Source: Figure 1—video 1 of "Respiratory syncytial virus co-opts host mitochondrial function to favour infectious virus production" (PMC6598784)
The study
The authors infect cultured human airway cells with RSV and use imaging, respiration measurements and fluorescent dyes to ask whether infection affects the host cell's mitochondria, and whether this matters for the virus.

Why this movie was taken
It is the uninfected control for companion movies of infected cells. A549 cells (human lung adenocarcinoma epithelial line) carry CellLight Mitochondria-RFP BacMam 2.0, which marks mitochondria (red), and were mock-infected, so no virus is present. Only the red channel is shown, in a single panel, with no other marker. Live imaging was by resonant scanning confocal microscopy (8 kHz, 32-times frame averaging). The caption says 6–8 h after mock infection, one frame every 10 min, played at 6 frames/s. The clock printed in the frames, however, runs from 00:00:00.000 to 00:02:38.509, apparently about 2 min 38 s; this does not match the caption, so the real time scale is uncertain. No scale bar is given.

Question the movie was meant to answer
How are mitochondria arranged in mock-infected cells, and does their arrangement change during imaging?

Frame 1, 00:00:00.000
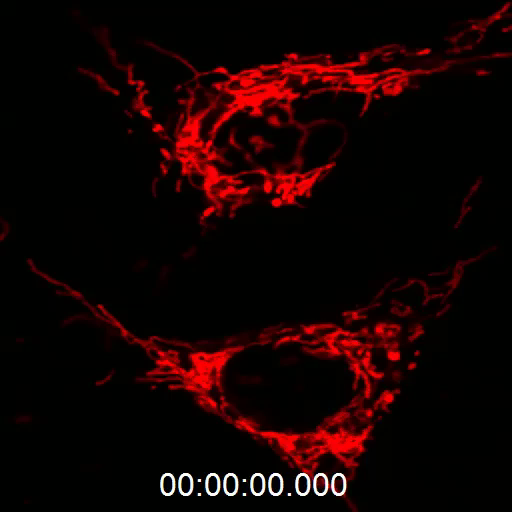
Two uninfected A549 airway epithelial cells are maintaining extended mitochondrial networks, the baseline for judging whether RSV disturbs these organelles. Mitochondria-RFP is targeted to the matrix, so it reports mitochondrial shape and position but not membrane potential or respiration. In mammalian cells generally, kinesin-1 carries mitochondria outward along microtubules and dynein carries them back toward the centrosome, while fusion (mitofusins, OPA1) and fission (DRP1) set their length. The arrangement at any moment reflects the balance of these activities, and the control asks whether that balance holds without virus.

At the start, mitochondria are densest around the nuclei but also reach far into the cell extensions. In one cell they surround an oval, nearly unlabelled area, evidently the nucleus, and thin tubules line up along a tapering process, probably following microtubule bundles. In the other, long parallel tubules run into an extension, and fainter, thin tubules loop across the presumed nuclear area, probably passing above or below the nucleus. Most mitochondria are tubular, so fusion is probably keeping pace with fission. Shorter, round and ring-like forms sit among them, which could reflect local fission, mild stress or tubules seen end-on. One frame cannot show movement.

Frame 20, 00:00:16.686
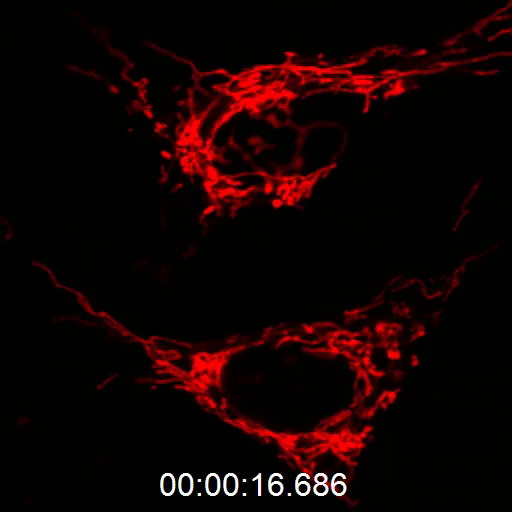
Both uninfected cells hold their overall mitochondrial layout while individual organelles shift within it. The dense perinuclear collars and the thin loops across the upper cell's presumed nucleus stay almost in place, probably because crowding, tethering and network connections limit their travel. Movement is easier to see in the thin periphery. In the lower cell's tapering process, the long tubules go from fairly straight to wavy without leaving their track, as pulling by motors or bending of microtubules could produce. Beside the upper cell, a peripheral mitochondrion first reaches farther outward, then its middle fades, leaving a rounded piece closer to the cell body. Stretching followed by fission would fit, but so would the middle slipping out of focus.

The movie repeats each image, so only two image steps, 8.3 s each on the printed clock, separate this point from the start. Single tubules can be followed from one image to the next, which favours that clock, since 10 min per step would give motors time to rearrange them. The signal falls by about 7% in the collar but 20% among the thin edge tubules, so a small focus drift probably adds to RFP bleaching.

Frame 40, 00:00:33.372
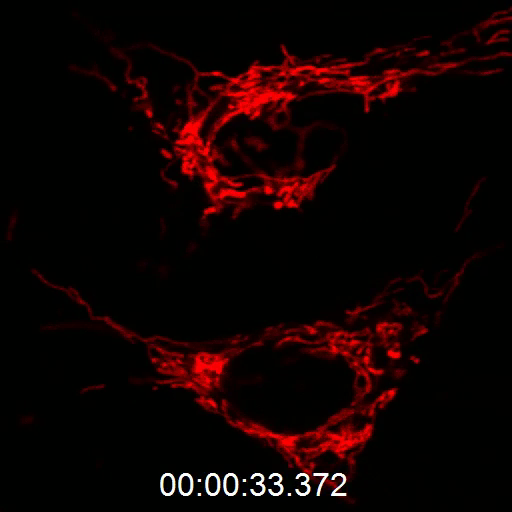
The uninfected cells are remodelling their peripheral mitochondria while the perinuclear network stays put. At the upper cell's edge, a thin tubule grows or is pulled outward until its tip meets a neighbouring wavy strand. In other mammalian cells, motors can draw such tubules along microtubules, and contacts can lead to mitofusin- and OPA1-driven fusion. Here matrix-RFP shows contact or close overlap, not mixing of contents. The nearby mitochondrion whose middle had faded now looks continuous with its rounded end, which weakens the earlier fission reading and favours a focus change or rapid rejoining.

Beside the lower cell, a short mitochondrion moves steadily away from the cell body and turns as it goes, probably carried outward by kinesin-1. Assuming a nucleus of typical size, its speed is roughly 0.1 µm/s on the printed clock, plausible for motor transport. The nearby tapering process keeps its tubules, now kinked, and neither cell shows fragmentation or perinuclear collapse.

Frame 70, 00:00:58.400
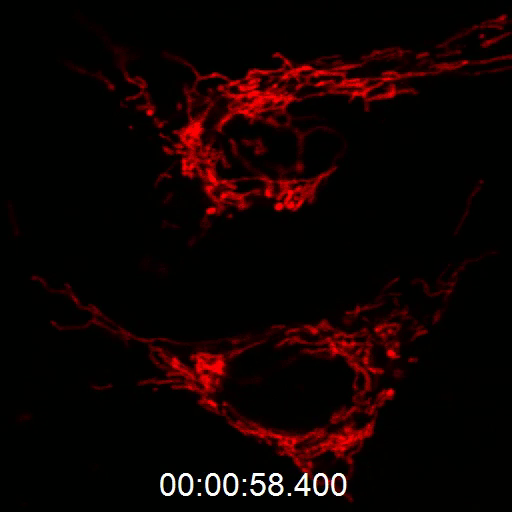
The uninfected cells are reversing some of their peripheral mitochondrial movements and connections without losing the overall layout. At the upper cell's edge, the tubule that had reached a neighbouring strand stays joined until about 50 s, and by 58 s a gap has opened partway along the bridge. The tubule now ends short, while the strand keeps a faint spur pointing back toward it. A break within the bridge fits brief fusion followed by fission, a sequence seen within a minute in HeLa cells [PMC3359327], better than simple withdrawal of the tip, although overlap cannot be excluded. The lower cell shows a similar gap in a long wavy tubule opposite its tapering process, although focus appears to shift slightly here, so part of that tubule may simply have left the optical plane.

The short mitochondrion that had been moving outward pauses, then slips back toward the lower cell's body. Such reversals are common where kinesin and dynein share a cargo, and dynein probably takes over here. In the tapering process, a faint neighbouring strand now looks like a side branch, by fusion or by coming into focus. The perinuclear collars and nuclear-area loops persist.

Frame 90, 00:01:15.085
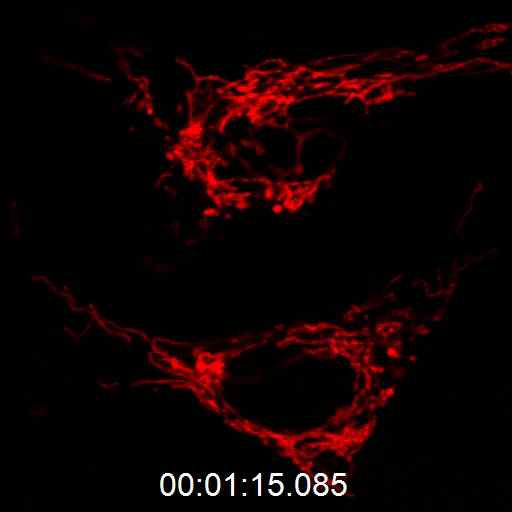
The uninfected cells keep reshaping single tubules while the network around them holds. In the lower cell's tapering process, the side branch draws back and folds into a V while its base stays at the junction. That shared movement favours a physical connection over mere overlap, though matrix-RFP alone cannot prove fusion. Nearby, the short mitochondrion slips further toward the cell body, then nearly stops, as a tubule from the perinuclear network lengthens toward it. The gap narrows but they do not join.

Along the wavy tubule opposite, fine side projections appear, probably pulled out by kinesin along crossing microtubules, as reported in other cells. The upper cell's detached-looking peripheral mitochondrion straightens and extends outward, probably under motor tension. At that cell's network edge, a free tubule tip lowers and becomes an arch, perhaps by contact with a neighbour. The perinuclear collars and nuclear-area loops persist, with no general fragmentation.

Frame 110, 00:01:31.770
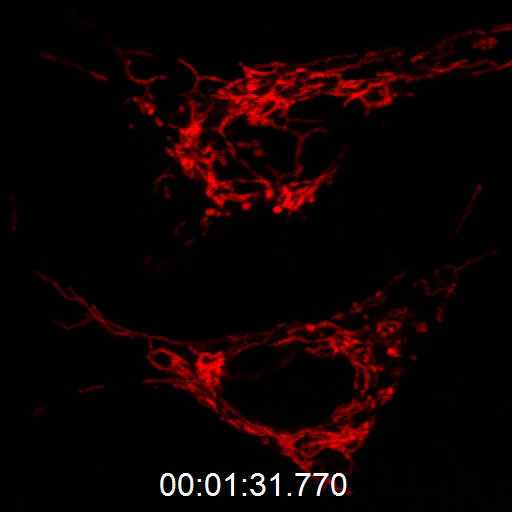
The uninfected cells keep remodelling individual tubules, now including one of the nuclear-area loops that had seemed so stable. In the upper cell, the loop's far side is still continuous at 1:23, no dimmer than at 1:15, and by 1:32 a gap separates two ends that keep roughly their former paths. The break is abrupt, and the central strand and the loop's remaining upper end grow no dimmer across it, which favours DRP1-driven fission over a rise or dip of the whole loop out of focus. No DRP1 marker is present, and a purely local tilt remains possible.

The lower cell's short mitochondrion reverses again, straightening and moving outward while the tubule that had approached it draws back. Their gap widens, so the approach ended without fusion, and kinesin-1 probably regained control of the cargo. In the tapering process, the V-shaped branch shortens, then reaches outward again from the same base, supporting a true attachment. Along the wavy tubule opposite, the side projections curl into a ring, through contact or overlap. The upper cell's edge strand sends a branch inward. Both perinuclear collars persist.

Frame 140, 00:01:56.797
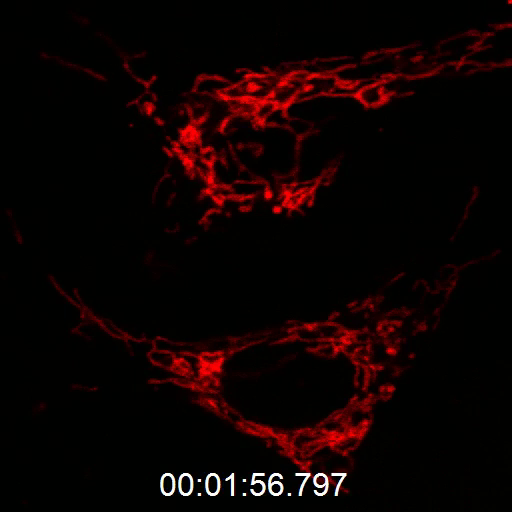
The uninfected cells now mainly withdraw mitochondrial side branches while the parent tubules survive. At the upper cell's network edge, a long free branch shrinks to a stub by 1:48 and is gone by 1:57, leaving its base as a smooth arch. Such retraction would follow if kinesin stopped pulling and membrane tension drew the branch back, though tilting out of focus could contribute. In the lower cell's tapering process, the side branch also shortens, while a thin new one appears on the opposite side.

The opened nuclear-area loop does not rejoin. Its upper end draws back from the gap while the central strand it hangs from stays clearly visible, which fits fission followed by slow retraction better than a focus change. Below the upper cell's collar, rounded pieces give way by 1:48 to a short continuous tubule, through fusion, or by existing pieces turning into the plane. The lower cell's short mitochondrion barely advances. Both perinuclear collars keep their place, so local turnover still leaves the overall arrangement intact.

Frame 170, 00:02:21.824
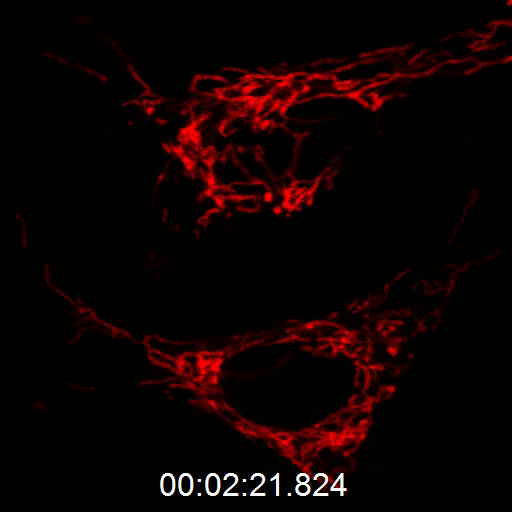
The upper cell's mitochondria form a new connection across the nuclear area while the earlier loop stays open. On the opposite side of the central strand from the gap, a hook-shaped piece unfolds. By 2:05 a faint strand links it to the central strand's base as a U, which tightens into a V by 2:22. Fusion through mitofusins and OPA1 would fit, but so would a strand rising into focus. The opened loop's upper end meanwhile keeps drawing back toward the central strand. This continued, one-way shortening supports a lasting break there, probably fission, with the freed end pulled in by membrane tension.

In the upper cell's extension, a ring opens into a fork by about 2:05, through fission, a released contact or tilting. At its edge, the branched strand loses its side branches and straightens, continuing the withdrawal already seen. In the lower cell's tapering process, the leading tubule instead lengthens and bends at its tip, probably pulled by kinesin-1. A perinuclear tubule again reaches toward the short mitochondrion without joining it. Both collars stay in place and neither network fragments.

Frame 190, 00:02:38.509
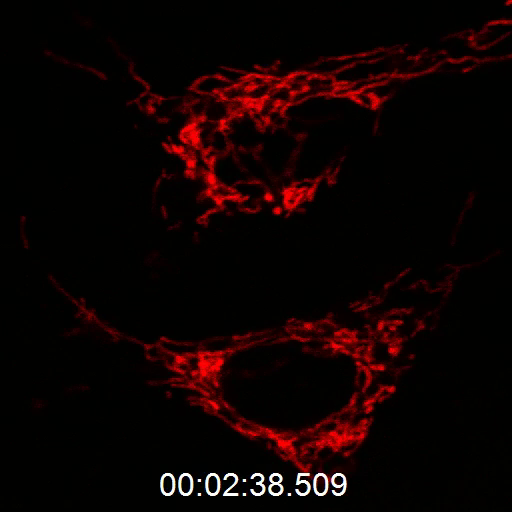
The uninfected cells end the recording with their mitochondrial arrangement preserved, although individual tubules are still changing. In the upper cell, the strands crossing the nuclear area, including the new V, lose about a third or more of their brightness together while keeping their paths, and the collar stays bright. The lower cell's perinuclear network brightens at the same moment. Fission would not dim separate tubules in step, so a small focus change is likelier. The opened loop has still not rejoined, and its upper end is now a short stub.

At the upper cell's collar, a free hook becomes continuous with neighbouring tubules by 2:38, through fusion or overlap. From the extension's base, a thin tubule that was only a faint trace at 2:22 is clear by 2:38, probably drawn out along a microtubule or entering focus. In the lower cell's tapering process, the bent leading tip present at 2:30 is gone by 2:38, through withdrawal or tilting. The perinuclear tubule draws back from the short mitochondrion, again without joining.

Over about 2.6 minutes on the printed clock, neither cell shows perinuclear collapse or general fragmentation, and the mean distance of labelled mitochondria from each nucleus ends within about 3% of its starting value. This cannot establish stability over hours.

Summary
Two uninfected A549 cells keep a dense perinuclear mitochondrial collar while constantly reshaping thinner tubules in their extensions. This fits a balance of kinesin-1 and dynein transport with fusion and fission, known from other mammalian cells; matrix-RFP shows only the resulting shapes. On the printed clock, the upper cell's edge tubule reaches a neighbouring strand by 0:25–0:33, and by 0:58 the bridge breaks partway, leaving a spur on the strand. The lower cell's short mitochondrion moves outward until about 0:42, slips back by 1:15, then moves outward again by 1:32, as alternating motor control would produce. In that cell's tapering process, a side branch folds into a V at 1:15 and is shorter by 1:57 while the parent tubule survives. The upper cell's nuclear-area loop opens abruptly by 1:32 and never rejoins; its upper end draws back to a stub, which favours fission. A separate V-shaped connection forms on the other side of the central strand by 2:22. By 2:38 both collars and the main extensions remain and most mitochondria are still tubular. The signal falls by about 30%, mostly in the first minute, probably from bleaching plus focus drift.

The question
Mitochondria in these mock-infected cells form collars around the nuclei and extended tubules in the cell processes. Their overall arrangement does not change, although individual tubules do: the mean distance of labelled mitochondria from each nucleus stays within about 4% of its starting value. In the infected companion movie the same measure falls by about a fifth, so clustering would have been detected. Comparing 0:00 with 2:38 shows the preserved layout; 0:33, 1:15 and 1:57 show the local remodelling within it, without perinuclear collapse or fragmentation. The movie answers the arrangement part clearly for these two cells and the stability part only partly. Single tubules can be followed between its 20 distinct images, which favours a recording of minutes. The infected companion carries a similarly short clock, yet its viral GFP rises more than tenfold, which is hard to fit into three minutes. The time scale therefore stays unresolved, and stability over hours is not established. The movie cannot report respiration or membrane potential.

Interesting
1. A perinuclear tubule approaches the lower cell's short mitochondrion by 1:15 and again by 2:22, withdrawing each time. Nearness alone may not trigger fusion, or the two may lie at different depths. The approaches are fairly certain; the meaning is not. Photoactivating one partner's matrix would test content mixing, with mitofusin depletion as a control.

2. Side branches extend and retract from lasting parent tubules, clearest in the lower cell's tapering process (1:15–1:57). In other mammalian cells KIF5B extends such thin tubules along microtubules, and they then retract [PMC7478960]; membrane tension may draw them back here. I am moderately confident. Microtubule co-labelling and KIF5B knockdown would test this.

3. Several strands cross the upper cell's nuclear area, but only faint ones cross the lower cell's. They could lie above or below the nucleus, or in nuclear-envelope grooves. The difference is visible, but may reflect only focal height. Fast z-stacks with a nuclear-envelope marker would decide, and a DRP1 marker at the gap would test whether the loop was cut.

